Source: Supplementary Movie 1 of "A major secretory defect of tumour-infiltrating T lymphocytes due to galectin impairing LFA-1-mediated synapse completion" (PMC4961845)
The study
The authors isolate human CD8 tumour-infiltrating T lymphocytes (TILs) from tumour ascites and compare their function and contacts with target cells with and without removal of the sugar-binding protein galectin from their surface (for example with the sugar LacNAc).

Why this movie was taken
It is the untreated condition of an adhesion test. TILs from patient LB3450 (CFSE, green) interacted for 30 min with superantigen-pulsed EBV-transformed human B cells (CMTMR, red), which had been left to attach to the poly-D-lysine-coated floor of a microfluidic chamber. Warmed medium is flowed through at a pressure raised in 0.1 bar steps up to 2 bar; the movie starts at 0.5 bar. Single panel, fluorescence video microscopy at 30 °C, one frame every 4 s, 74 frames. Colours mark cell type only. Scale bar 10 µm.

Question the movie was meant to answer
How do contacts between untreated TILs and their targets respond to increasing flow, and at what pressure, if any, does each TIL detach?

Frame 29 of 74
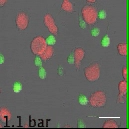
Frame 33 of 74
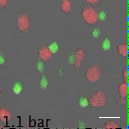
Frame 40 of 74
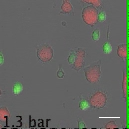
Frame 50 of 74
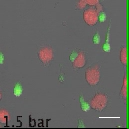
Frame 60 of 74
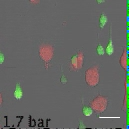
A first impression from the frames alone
TIL stops creeping, and may pull back slightly, while flow keeps rising and CFSE enters its thread. Frames: the TIL creeps downstream to about 1.3 bar on a thread with little or no CFSE, whose upstream end lies near the cell's starting position. At frames 42-44 CFSE appears in the thread. The body then holds position to about 1.7 bar, its leading edge if anything slightly upstream at frames 55-57, before moving downstream again at 59-61 and detaching. A passive tether under rising drag should lengthen. Inference: cytoplasm or actin entering the thread may stiffen or contract it, or the smaller body may feel less drag. A second TIL, beside the lower-right B cell, shows a CFSE-filled arm over nearly the same interval, so either a shared pressure trigger or refocusing after frames 40-42 could set the timing.

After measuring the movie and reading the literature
T cell on a thread stops yielding to flow
Two T cells hanging in a current on thin threads stayed in place while the current was turned up and cell contents filled their threads, but most cells with filled threads kept drifting, and true pulling-back against the flow was not shown.

No test of cause is possible here: the movies carry no actin marker, drug or constant-pressure control. The test of pull-back that could be run came out against it.

T cells pulled by flow can stay attached through a thin strand. The first reader noticed one that stopped yielding while flow rose. That is real. The bright TIL crept at 0.90 px per frame in frames 20-34, slowed from about frame 35, and stood still in frames 43-57 (-0.02 px per frame) from 1.4 to 1.7 bar. A stuck debris spot rules out stage drift. Its thread did fill: the abrupt onset at frame 43 coincides with refocusing, but signal then rose 2.4-fold by frame 50 as the body dimmed.

A neighbour repeats this partly. TIL2 stood still in frames 68-74 (-0.020 +/- 0.017 px per frame, 1.9-2.0 bar) as its thread rose from 38 to 86 units. Its earlier 2 px upstream shift largely spans a refocus and came before filling, so it is not evidence for contraction. The bright TIL's own pull-back is likewise confounded by focus or under 0.5 µm.

The counts limit the claim. Of nine TILs followed long enough in two movies, two held still while filling, both in Movie 1; five had filled tails yet kept moving. A LacNAc-treated TIL stalled for 17 frames, starting with a dark thread. Stalls are therefore fairly common, and filling is neither sufficient nor clearly first.

Load changed too. Pressure times bulb width squared rose during creep and levelled off during the stall as the bulb narrowed. An upstream B-cell clump was gone at frame 59, and at once all three TILs behind it stepped 3.6-5.6 px downstream while two outside moved under 0.7 px. Lost shelter thus explains the end of the stall. It does not explain the start: TIL2, in the same wake, accelerated meanwhile, the bright TIL slowed before the clump grew, and its load estimate stayed above creep values.

I favour passive tether mechanics under altered load (about 65%); active stiffening and floor re-adhesion are each about 15%.

Fig. 4a shows both threads without comment; 4b-c and Supplementary Fig. 10 give detachment and computed drag only. The nearest paper opened, PMC8230032, covers force-dependent elongation and retraction of neutrophil tethers. What is left as new is a stationary T cell with a filling tether under a rising ramp, seen in two cells.

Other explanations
(a) Active or actin-based stiffening or contraction, about 15%, lowered after the re-test. For: 2 cells hold still while their threads fill and nominal pressure rises. Against: no upstream movement during filling in either cell beyond the resolution limit (TIL2 f68-74 -0.020 +/- 0.017; bright f43-57 -0.022 px/frame); 5 of 9 TILs with filled tails keep moving; slowing precedes visible CFSE. Untested with markers or drugs.
(b) Re-adhesion of the body or thread to the poly-D-lysine floor, about 15%. For: coated floor; would also explain stalls without filling (left TIL f31-40, slope 0.00; Movie 2 TIL B). Against in the bright TIL: the body shifts sideways about 3 px and downstream together at f59-60. Not excluded for TIL2.
(c) Focus artefact, about 5% for the stall itself. It does account for the timing of the CFSE onset at f42-43 and for part of both apparent pull-backs, but not for the 15-frame plateau or filling f43-50.
(d) Shared pressure trigger: not supported; the bright and lower-right arms appear at one refocus, and TIL2 fills only at 1.9-2.0 bar.

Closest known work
Nearest opened: PMC8230032 (passages), review of neutrophil tethers: force positively tied to elongation rate, Kelvin-Voigt phase before crossover, long tethers can retract given time, actin inside neutrophil tethers not demonstrated. Same: load-bearing leukocyte tethers in flow. Left as new: T cells, with the body stationary and cytoplasmic dye filling the tether while pressure rises, in 2 cells.
PMC10032539 (opened; passages): T. cruzi on nanotubules; extension increases with shear, return when flow stops. Differs: parasite; no stall under a rising ramp in the passages read.
PMC3656870 (opened; passages): monocyte tethers by AFM; model of tethered-cell velocity from drag, threshold force and viscosity. Differs: no flow movie.
PMC4928115 (abstract only): neutrophil tethers 2-30 µm, forward microjump when one breaks. Differs: rolling cells.
PMC4256016 (abstract only): yielding elastic bacterial tethers.
Ten searches found no T-cell tether stalling and filling under rising flow; the search covers titles and abstracts only.

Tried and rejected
Withdrawn from my first draft: TIL2's 1 µm upstream movement as support for contraction. Re-test: 0.8 px falls in a refocus step, L is flat f68-74, and the thread was empty until f67. In its favour, both TIL2 body edges shifted upstream together by 0.9 px at f64-66, unlike symmetric blur, so a small real recoil (after the f59 surge) is possible but unproven. Stage drift rejected in Movie 1. Duplicate or frozen frames rejected: frame differences 2.3-4.8. Threshold choice rejected. CFSE filling as sufficient cause of a stall rejected by 5 of 9 TILs. Shelter as sole cause rejected by TIL2. The first tracker printed nothing and was replaced; the small faint TIL is lost at f38; Movie 2 TIL D is lost at about f24 and TIL E gave no usable edge; Movie 2 TIL C's negative window (f50-59) follows an edge jump and is not counted as pull-back.

